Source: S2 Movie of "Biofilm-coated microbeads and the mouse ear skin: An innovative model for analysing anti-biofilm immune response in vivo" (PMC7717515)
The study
The authors inject Staphylococcus aureus into the ear skin of living, anaesthetised mice, either as biofilm coated on silica microbeads (4.3 µm) or as free planktonic bacteria mixed with uncoated microbeads, with beads in PBS as control, and film innate immune cells by intravital confocal microscopy.

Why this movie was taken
It is the planktonic bacteria plus uncoated microbeads condition, in a LysM-EGFP transgenic mouse (about 10^5 beads and 10^7 bacteria injected intradermally). Green is EGFP in phagocytic cells (neutrophils and monocytes/macrophages). Magenta is mCherry from the S. aureus SH1000 strain; hairs are autofluorescent and also appear magenta. No label is described for the beads. Single merged view of the ear tissue; frames are maximum projections of z-stacks taken 77.11 s apart. The printed clock (hours:minutes after injection) runs from 04:35 to 05:04 over 24 frames. Scale bar 100 µm.

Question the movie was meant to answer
How are the EGFP+ cells distributed at the injection site, how do they move, and how are they placed relative to the bacteria over this half hour?

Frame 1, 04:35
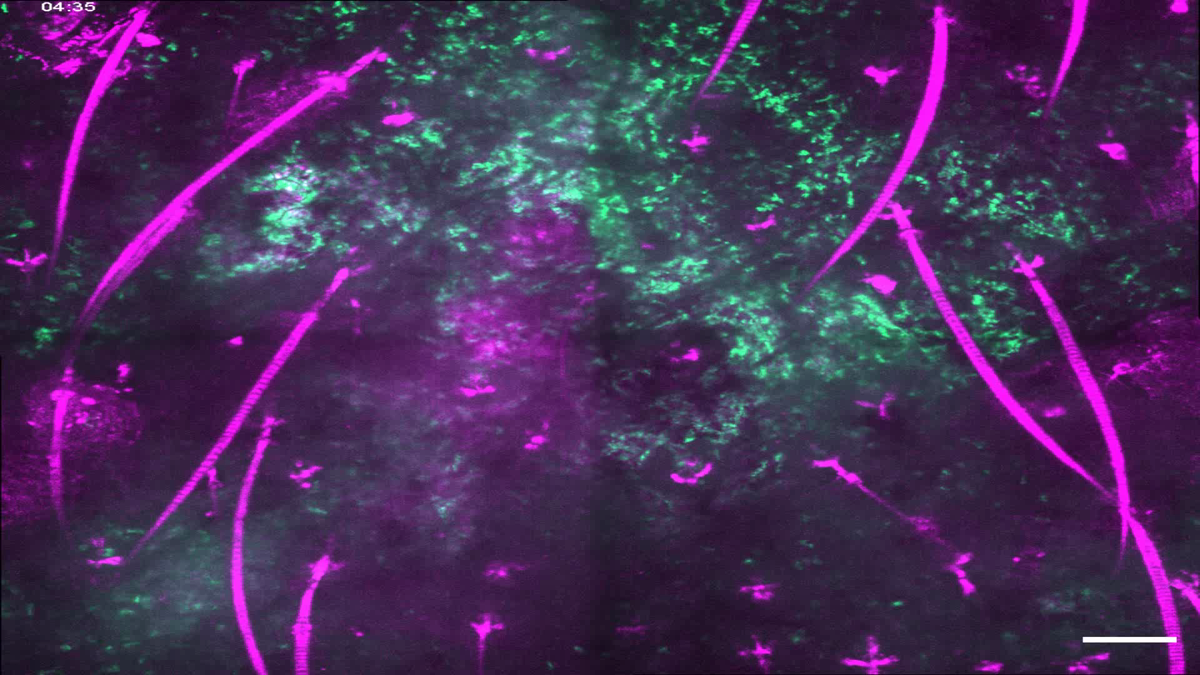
The dermis of this mouse ear is already in acute inflammation about four and a half hours after receiving free *S. aureus* and bare beads. In infected skin generally, resident macrophages and other sentinels sense bacterial products and release chemoattractants. Neutrophils then leave nearby venules, crawl through the collagen matrix and engulf bacteria; monocytes usually follow later. LysM-EGFP marks these phagocytes without separating the types, but in this ear model the early response is mostly neutrophils [PMC8435793], so they are the probable majority here.

The EGFP+ cells have gathered in a broad, uneven band of clusters, while much of the surrounding dermis holds few. In the close-up, many are elongated or irregular, as crawling leukocytes are, alongside rounder cells and dense groups.

The hazy mCherry patches beside this band are probably the largest bacterial deposit, and phagocytes border and partly overlap them, although a seam between image tiles hides their true extent. The dense cluster beside the long oblique hair also holds some two dozen discrete mCherry bodies, about 6 µm across, among its EGFP+ cells. They are probably bacterial aggregates or bacteria-laden phagocytes; overlap in a projection does not prove uptake. Hair shafts, and probably the branched structures and glandular patches beside hairs, are autofluorescent.

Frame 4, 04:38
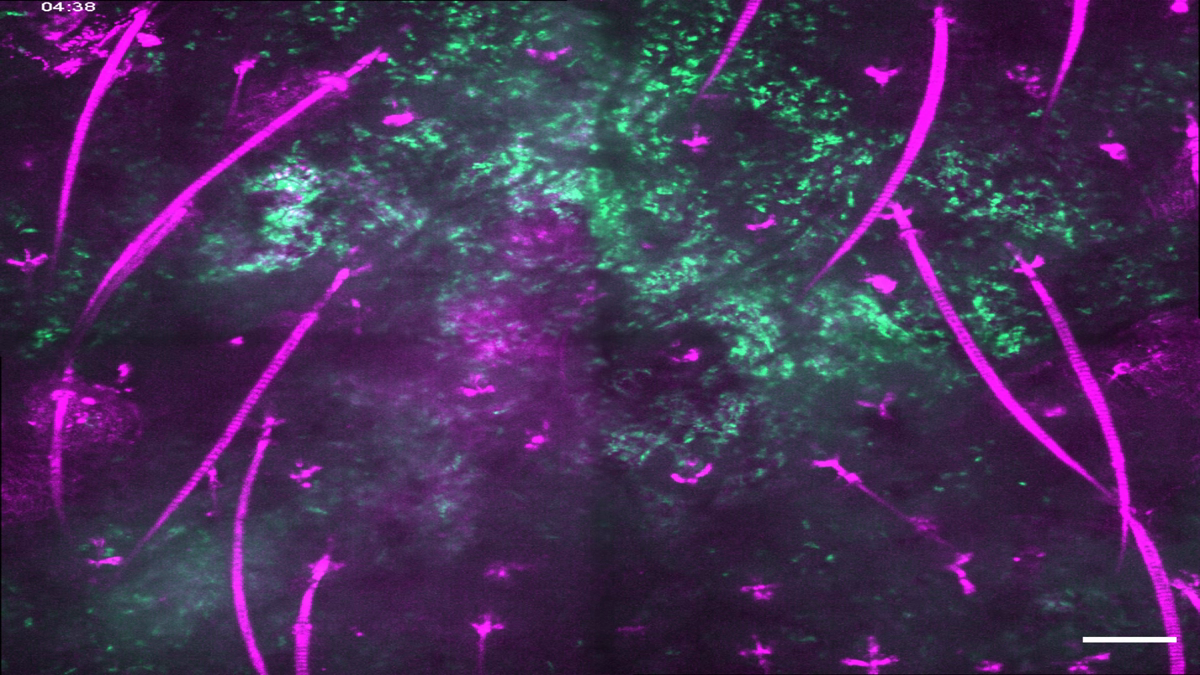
The phagocytes in the looser part of the infiltrate are crawling individually, while the tissue-scale pattern of the infiltrate holds. Across the open dermis beyond the bacterial deposit, bright EGFP+ cells change position and outline from one time point to the next, while hair shafts stay fixed, so tissue drift does not explain the rearrangement. Neutrophils in inflamed skin commonly crawl at several micrometres per minute, by actin-driven protrusion and rear contraction. That would carry a cell one or two body lengths in three minutes, which fits shifts of this size, although 77 s sampling makes most individual paths ambiguous.

The dense clusters behave differently: nearly the same fine arrangement of EGFP+ cells persists at each time point, so most of their cells are almost stationary rather than being replaced by others at the same rate. In this ear model, phagocytes slow down where they contact *S. aureus* [PMC6990489]. Such contact probably contributes to arrest in the cluster that holds discrete mCherry bodies, and crowding or adhesion may act elsewhere.

The hazy mCherry deposit neither spreads nor shrinks visibly, and no collective advance toward it appears. So far this looks like local searching around an arrested core rather than a directed wave.

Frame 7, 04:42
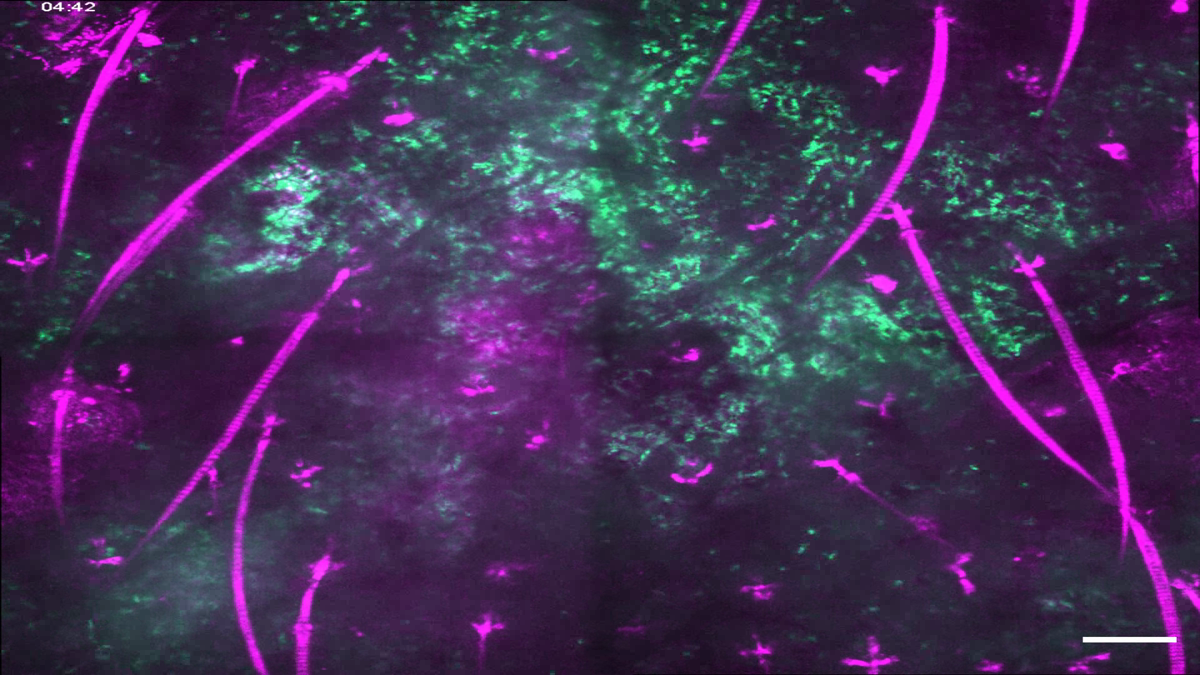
The phagocytes keep crawling locally, and the infiltrate keeps its overall form. Individual EGFP+ cells in the loose arc around the cell-poor patch of dermis shift and change outline at every time point, yet the arc neither closes in nor disperses. Its cells are therefore motile without a visible net direction, as expected if attractant gradients here are shallow or conflicting, or if the cells have already reached the zone that retains them.

One EGFP+ cell newly comes into view inside the patch, next to a small branched autofluorescent structure. It is absent at 04:38, faint at 04:40 and bright by 04:42, without a visible approach across the patch, so it probably rose from another depth.

Tissue architecture probably shapes some of this movement. Near the obliquely lying hair shaft, elongated cells lie in short files parallel to faint streaks in the dermis, and the file nearest the hair brightens. These streaks could be collagen bundles or vessel borders, which guide crawling leukocytes in other tissues, but I cannot follow single cells along them reliably.

The dense clusters stay in place, and the mCherry haze shows no clear loss or new invasion by phagocytes.

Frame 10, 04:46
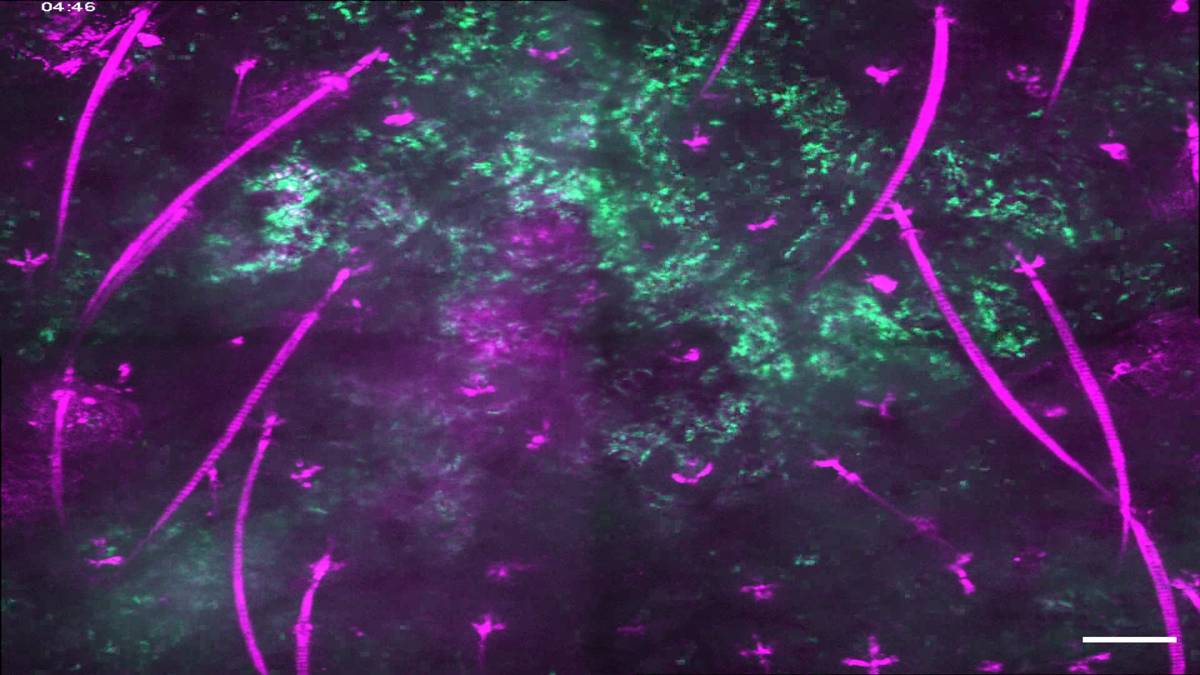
The phagocytes now differ visibly in motility, while the infiltrate as a whole remains in place. Most EGFP+ cells in the loose arc keep changing position and outline between time points. However, the isolated cell that came into view beside the small branched structure moves less than 2 µm over the four minutes, and an upright, elongated cell near the hair holds its place just as closely. Because the isolated cell appeared only minutes ago, a recently arrived, paused phagocyte is more likely than a settled resident macrophage; LysM-EGFP cannot tell them apart for the cell by the hair.

The short file near the oblique hair becomes brighter and more continuous along the same line. More cells joining a fixed tissue guide could do this, although I cannot tell whether the same cells remain in it.

The dense clusters keep their borders, and the mCherry haze shows no clear loss or influx of phagocytes. Video compression holds much of the dim tissue static during this interval, so stillness there is weak evidence, but the motility of the bright arc cells is still resolved.

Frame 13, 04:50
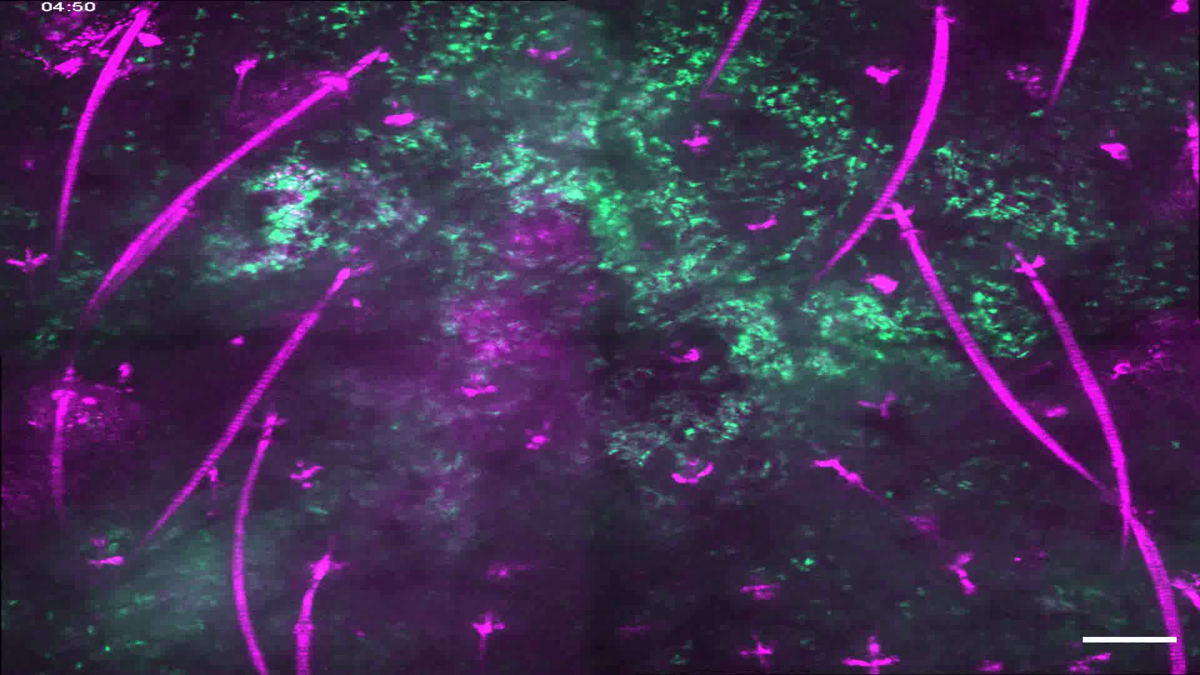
The phagocytes continue to rearrange locally, and the arc around the cell-poor dermis keeps its overall spacing. Its EGFP+ cells form and leave small clumps from one time point to the next, but neighbours stay about 10 to 12 µm apart, as they were at 04:35. Independent crawling would produce this, since cells that meet briefly without firm adhesion drift apart again. Compression suppresses faint detail here, so apparent thinning of dim cells is not evidence of dispersal.

The upright, elongated cell near the hair, stationary at 04:46, stretches and shifts about 8 µm along the hair by 04:50. Its earlier stillness was therefore a pause, which favours a motile phagocyte over a sedentary resident.

The file beside the oblique hair persists as a nearly continuous streak with a bright cell at its lower end, which stays in place. This fits cells held along a fixed tissue structure.

The isolated cell beside the branched structure has still hardly moved. The dense clusters persist, and the mCherry haze dims slightly together with autofluorescent patches elsewhere, which points to bleaching rather than bacterial clearance.

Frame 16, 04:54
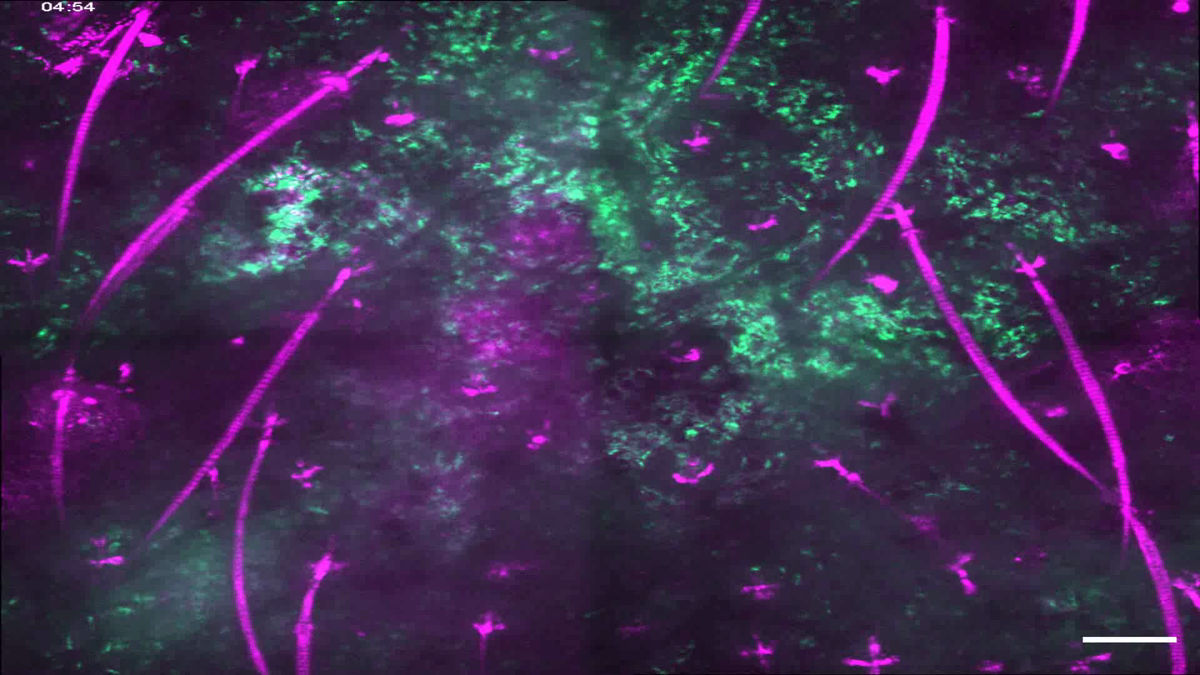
The phagocytes along the arc keep exchanging neighbours, with neither gathering nor dispersal. Bright EGFP+ cells beside the upper hair bunch and separate between 04:51 and 04:54, but the number of cells inside the cell-poor dermis does not rise. Local crawling, perhaps with brief mutual attraction, could produce this. Neutrophil swarming in other tissues builds denser, growing clusters, which I do not see here.

From 04:52, thin EGFP+ streaks stand out along curved lines on the rim of the cell-poor patch, and the row near the oblique hair tip now extends along a shallower curve beside a dark channel. These are probably phagocytes lining vessels or collagen bundles, although a small depth change may have revealed cells already there.

The isolated cell by the branched structure remains nearly in place but changes shape: from 04:52 its compact body sends out a thin process on the side away from the upper part of the arc. This is how a crawling leukocyte extends its front before moving.

The dense clusters and the pattern of the mCherry haze are essentially unchanged, with no net advance toward the bacteria.

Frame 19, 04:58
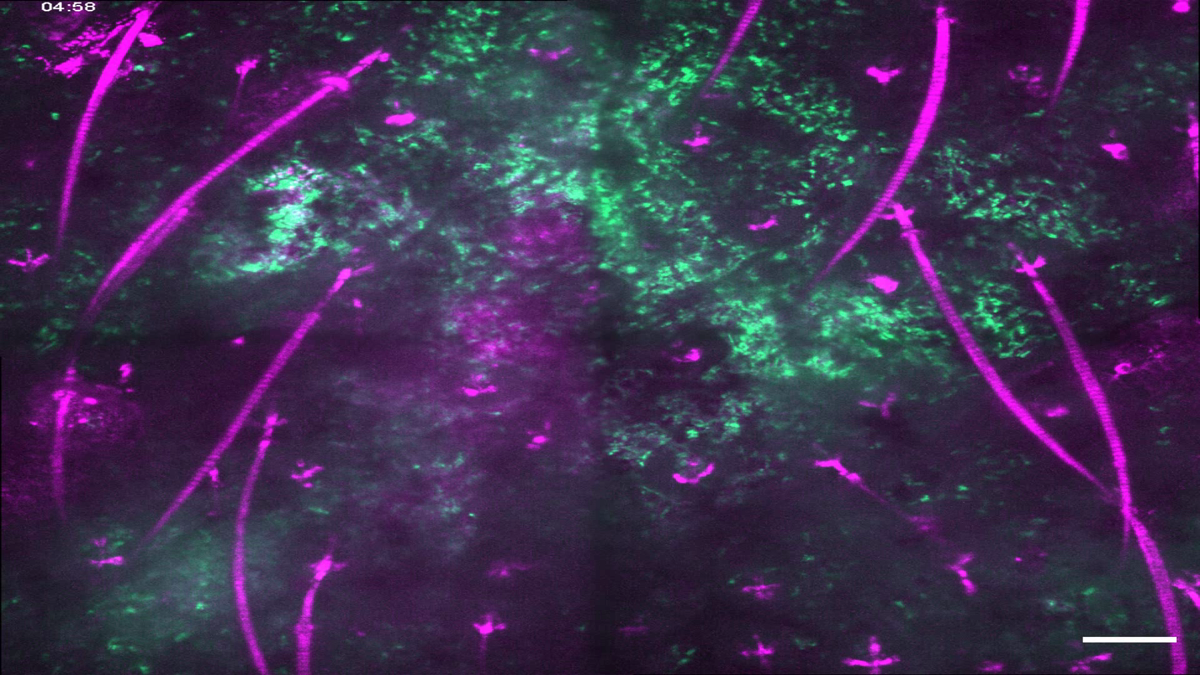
The phagocytes continue to redistribute locally, and the cell-poor patch of dermis stays sparsely occupied without filling. EGFP+ cells near the upper hair change spacing between 04:54 and 04:58, as independently crawling cells do. Small, dim EGFP+ cells become easier to see within the patch from 04:56, but fine detail recovers across the whole image at that time and similar cells were present from the start, so this is not evidence of entry.

The isolated cell by the branched structure is preparing to move rather than remaining arrested. Its process lengthens and brightens, and by 04:58 two bright lobes joined end to end span more than 20 µm. One stretched phagocyte shifting its contents into its leading part is the likeliest reading, although a second cell meeting the first would look similar.

The row along the curved channel near the oblique hair tip becomes patchy at 04:55 and is clear again by 04:56. Rapid disassembly and reassembly is unlikely, so this favours a persistent tissue track seen through small changes in depth or image detail.

The dense clusters and mCherry haze hold, still without directed phagocyte advance or visible bacterial clearance.

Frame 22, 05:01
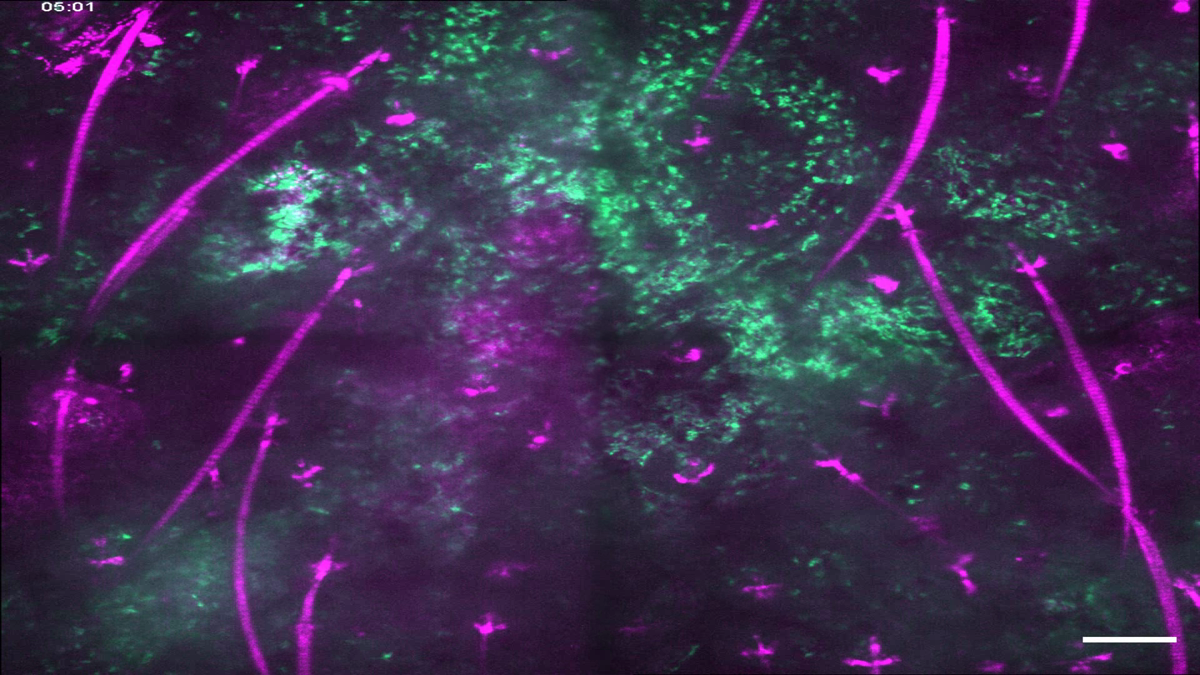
The phagocytes continue individual crawling within a steady infiltrate. Along the arc beside the upper hair, EGFP+ cells change spacing and outline at each time point, and by 05:01 the upper and middle groups form a looser, more continuous belt. The centre of the cell-poor patch does not fill further.

The isolated cell by the branched structure now relocates. After 04:58 its fluorescence passes from the rear lobe into the front one, the rear fades, and by 05:01 a single elongated body lies where the front had been, more than 10 µm from its resting place. Protrusion, forward transfer of the cell body and rear retraction are the steps of leukocyte crawling, so this cell had paused rather than settled.

The row along the curved channel near the oblique hair tip stays recognisable throughout, with gaps opening and closing between its cells while its brighter bodies hold their places. This strengthens the case for a fixed tissue track, probably a vessel border or collagen bundle.

The dense clusters keep their borders and much of their internal arrangement, so their cells are mostly retained in place. The mCherry haze is neither invaded nor visibly depleted beyond the dimming shared by autofluorescent tissue.

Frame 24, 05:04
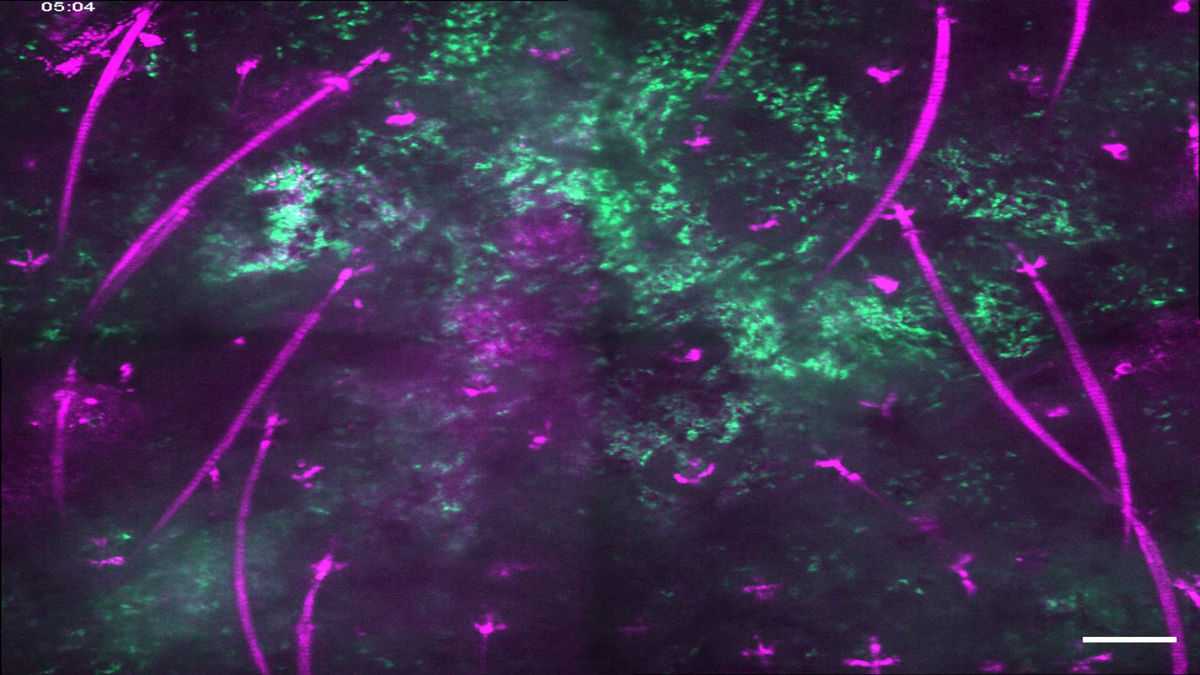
The phagocytes end the half hour still crawling locally within an infiltrate that has kept its form. In the arc beside the upper hair, the upper EGFP+ cells string out and then bunch again. The cell-poor patch holds about as many cells as at the start; the one clear newcomer since about 05:00 is a dim cell near the isolated one, so any entry is slight.

The isolated cell by the branched structure has slowed again at its new position, roughly 20 µm from where it rested at 04:42. Such stop-and-go crawling fits a neutrophil or monocyte better than a sedentary resident macrophage, without proving identity. The row near the oblique hair tip remains visible, consistent with a fixed tissue track.

The dense clusters still border the mCherry haze, with no convergence on it. The haze is dimmer than at 04:35 by about a sixth, but autofluorescent patches beside hairs have dimmed at least as much, so bleaching explains it and clearance is not shown. Across the movie, motile phagocytes surround nearly stationary clusters beside the bacteria. Recruitment was probably largely established before filming, with bacterial contact, crowding or local cues now retaining cells; uptake cannot be judged here.

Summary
Innate immune cells in infected skin follow chemoattractants out of vessels, crawl through the collagen matrix and engulf bacteria. By 04:35 the LysM-EGFP+ phagocytes, probably mostly neutrophils, had already gathered in a broad, uneven infiltrate with dense clusters, a loose arc around a cell-poor patch of dermis, and a border with the hazy mCherry patches that are probably the largest bacterial deposit. From 04:35 to 05:04 cells in the arc changed position and outline at nearly every time point without closing in or dispersing, while cells in the dense clusters were almost stationary. Some cells switched state: one appeared in the patch by 04:41, rested for about ten minutes, stretched and then crawled, ending about 20 µm away. Total EGFP rose only about 2%, so recruitment was probably largely established before filming. The dense clusters kept much of their fine cell arrangement, which favours retention of the same cells over balanced exchange; in the arc, exchange cannot be excluded. The mCherry haze dimmed about 17%, no more than autofluorescent patches, so clearance is not shown.

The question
The movie answers this partly. Distribution is clear: EGFP+ cells form a patchy, clustered infiltrate beside and partly over the probable bacterial deposit, with sparse dermis elsewhere, and this pattern is recognisable at 04:35, 04:50 and 05:04. Movement is answered qualitatively: arc cells crawl locally, clustered cells hardly move, and no collective advance toward the mCherry haze stands out from measurement noise (compare 04:42, 04:50 and 04:58). This fits earlier work in this ear model, where phagocytes slow on contact with *S. aureus* [PMC6990489]. Speeds and tracks of most cells are unreliable because cells are crowded and sampled every 77 s, and compression blurs dim cells from about 04:43 to 04:54. Placement relative to bacteria is approximate: single bacteria are not resolved, autofluorescence shares the channel, a tile seam cuts the deposit, and projection hides depth. Contact is likely in one cluster, but uptake remains unanswered.

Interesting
1. The dense phagocyte cluster beside the long oblique hair, away from the main haze, contains some 25 to 35 discrete mCherry bodies, about 6 µm across, from 04:35 to 05:04. A dense EGFP+ cluster in the study's bead-only movie lacks such bodies, so bleed-through or beads alone are unlikely, although imaging settings may differ. Aggregates, bacteria attached to beads and bacteria inside phagocytes remain possible. An association with bacteria is fairly likely; uptake is uncertain. Single z-planes and unlabelled bacteria would test it.

2. The arc encloses a patch that stays cell-poor for half an hour, with no sustained entry. A structural barrier or weak local attractant could exclude cells. The pattern is fairly certain, the cause is not. Collagen (second-harmonic) and vessel imaging with 3D tracking would help.

3. Stillness means different things for different cells. The isolated cell beside a branched structure and an upright cell near the hair both rested and then moved, as paused phagocytes do. Another cell, on the far side of the oblique hair, stayed within about 1 µm throughout and could be a resident macrophage. The motion is well supported, identity unknown. Ly6G and macrophage labelling, with faster imaging, would separate them.

